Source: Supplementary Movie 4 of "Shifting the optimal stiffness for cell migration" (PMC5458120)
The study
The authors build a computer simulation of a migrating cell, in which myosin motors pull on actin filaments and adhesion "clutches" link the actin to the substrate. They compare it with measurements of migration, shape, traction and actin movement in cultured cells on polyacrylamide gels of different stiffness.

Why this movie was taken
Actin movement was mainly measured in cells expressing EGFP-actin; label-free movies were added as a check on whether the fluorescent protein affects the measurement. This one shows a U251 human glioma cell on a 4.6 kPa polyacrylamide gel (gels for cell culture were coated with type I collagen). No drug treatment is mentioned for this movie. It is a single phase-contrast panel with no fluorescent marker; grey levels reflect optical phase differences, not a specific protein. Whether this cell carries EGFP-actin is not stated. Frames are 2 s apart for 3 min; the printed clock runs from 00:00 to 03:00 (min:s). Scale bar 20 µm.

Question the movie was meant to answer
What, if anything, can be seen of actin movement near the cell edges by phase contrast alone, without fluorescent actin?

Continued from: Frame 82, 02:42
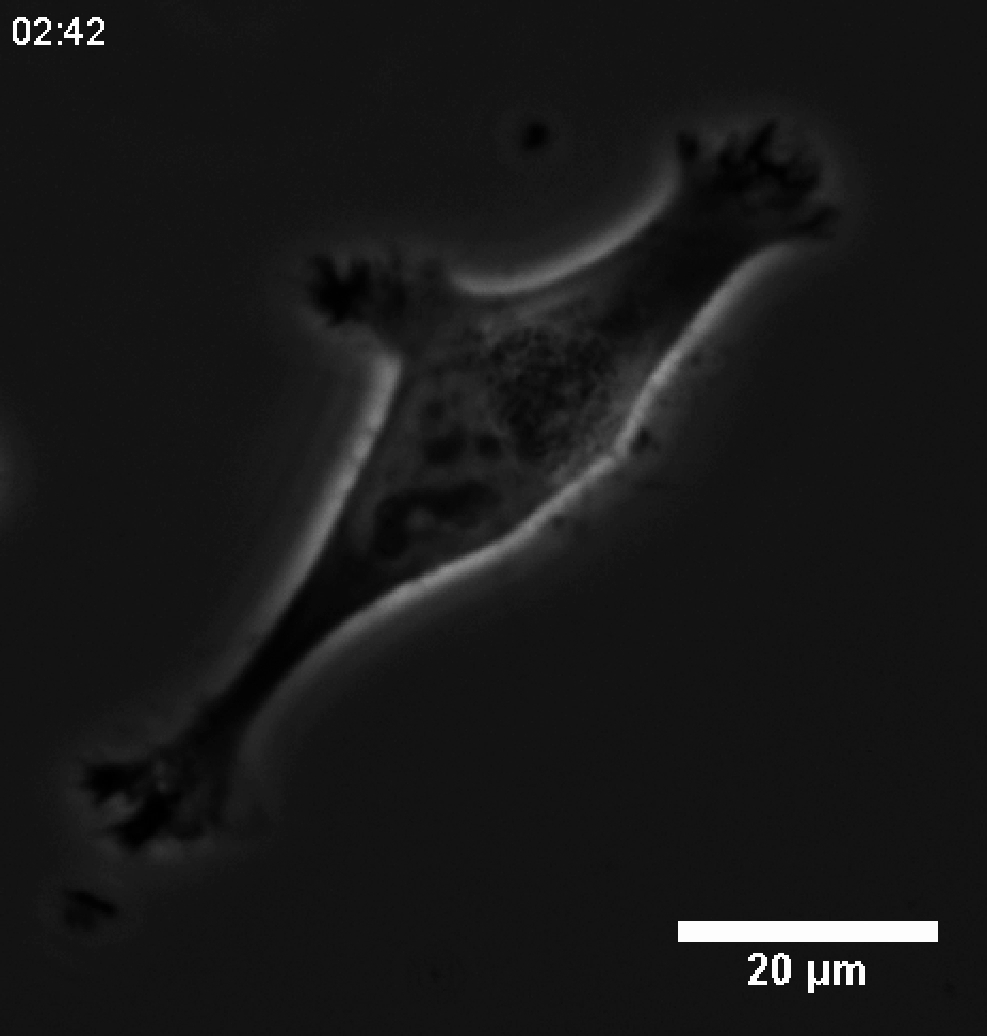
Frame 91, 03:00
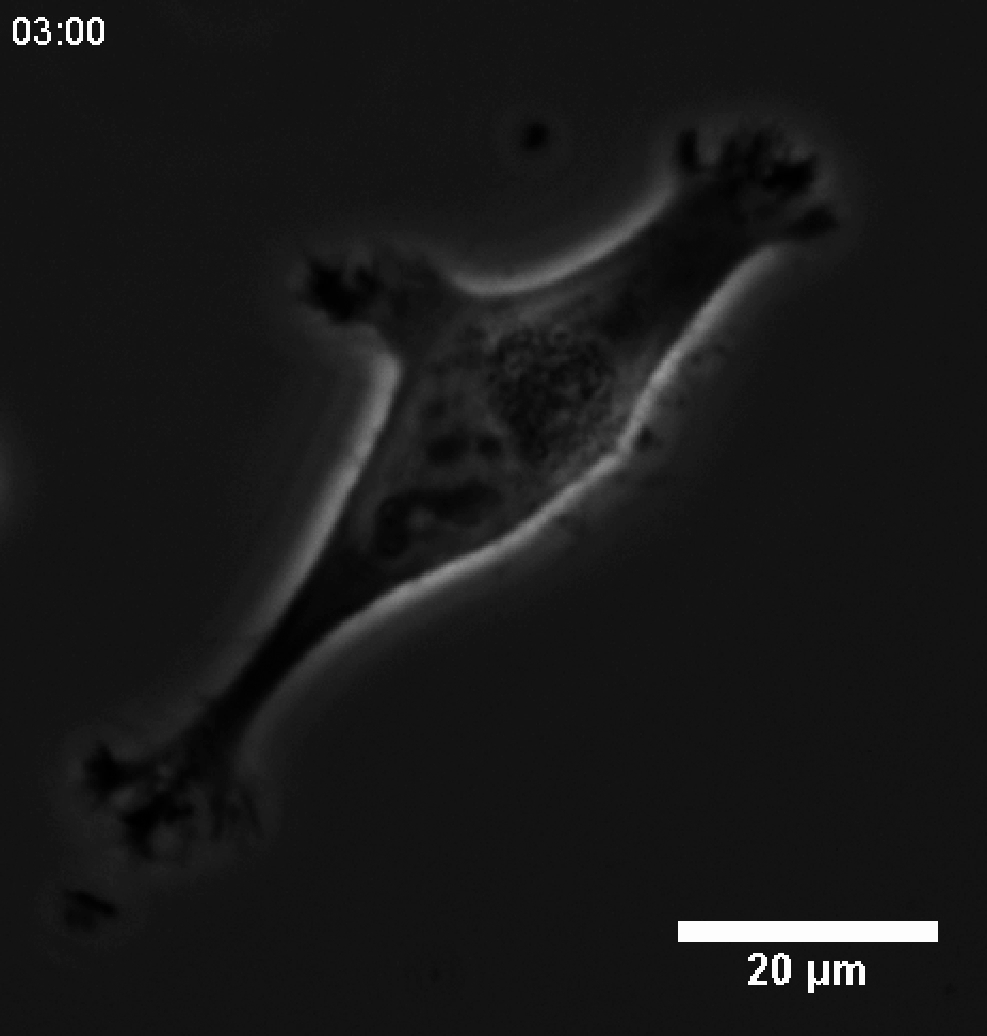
The cell ends the three minutes still held at three anchors, with new protrusion beginning where an edge had been quiet. At the narrow end, fine spikes fan out beside the shaft by about 2 µm, distinct by about 02:52. Actin bundles probably polymerise there, although an unfolding ruffle could also produce them. The neighbouring blunt masses become more ragged without a clear advance, and their folds keep drifting inward at about 50 nm/s.

On the flank protrusion, the short fingers merge into a compact mass as the folds behind it move inward and fade. Its outer edge keeps the ground it gained, about 1.5 µm beyond where it stood a minute ago, so that outgrowth has lasted. On its trailing side the concave edge creeps nearly another micrometre into the base, so this anchor is shifting as well as renewing itself. At the broad end, the tallest spikes give way to a shorter fringe, while the faint spikes on the convex flank gather into a dense lobe.

The span and the other concave margins hold, consistent with clutches turning over while traction stays roughly balanced. Phase contrast reveals both edge remodelling and a steady inward movement of dense folds, most simply read as retrograde actin flow.

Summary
This U251 cell pulls against itself through three adhesive protrusions, two at the ends of its long axis and one on its flank. In migrating cells generally, actin assembles at such edges, is carried inward by myosin and by the push of assembly, and passes force to the gel through clutches. Here the force balance is inferred from smooth, taut margins and a span that stays constant to within about a micrometre.

The ends remodelled throughout, with dense folds moving inward beneath edges that advanced and retreated. At the narrow end folds joined (00:48), spread (01:10), formed a wedge (01:58) and a blade (02:18), then blunted (02:42); fine spikes appeared beside the shaft by about 02:52. The broad end drew out a finger (01:34) that had become a stub by 02:18. The flank protrusion lost most of its inner clump by 01:10, and its outer edge then gained about 1.5 µm after 01:58 and kept it, while the concave edge at its base crept inward by up to 2 µm over the movie.

No anchor detached. The flank protrusion made the clearest net advance, but neither end of the long axis clearly led.

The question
Yes: inward movement near the edges can be seen and measured by phase contrast alone. In the 2 s frames, phase-dense folds at all three ends drift toward the cell body, often for 2–3 µm over about a minute. Folds that travelled at least a micrometre moved at a median of about 50 nm/s at the narrow and broad ends and 35 nm/s at the flank, and none moved outward that far. The isolated patch on the gel, measured the same way, did not move. Flow slowed at the narrow end around 01:10–01:34 and at the flank around 01:10–01:58.

Edge position is a poor guide to this flow, because the edge can hold or advance while material behind it goes backward. The EGFP-actin cell of the companion movie, on a 9 kPa gel, gives a median of about 50 nm/s at its more active end by the same tracking, so the two look alike, though two cells cannot show that the label has no effect. Other work has matched phase-contrast and fluorescent-actin flow speeds within one cell (PMC2535565), and similar speeds were reported for U251 cells with and without EGFP-actin (PMC6345402). That makes actin flow the best reading, although phase contrast here does not identify the molecule, and folding ruffles probably add to some changes.

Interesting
1. The side of the cell body opposite the flank protrusion becomes angular beside a dark spot from about 02:18. The point stands out by only about 0.5 µm, and the margins to either side draw in by 0.3–0.6 µm. An attachment holding one point against a tightening edge would explain both; organelles pressing outward would explain only the first. I am fairly sure of the shape change, unsure of the cause. Myosin and paxillin imaging would test it.

2. The granular organelle region looks rounder and better bounded by 02:18 and 03:00. It lies beside a smooth area with compact dark bodies that is probably the nucleus with its nucleoli. Organelles may be clustering, but focus drift could contribute. My confidence is low to moderate. Nuclear, lysosomal and centrosomal labels with z-stacks would tell.

3. The isolated patch beyond the narrow end stays fixed for three minutes while nearby folds flow and turn over. It could be a residue left by the cell, a firmly adherent membrane remnant, or debris. Its immobility is clear; its identity is not. A membrane dye, or following the cell as it leaves, would distinguish these.

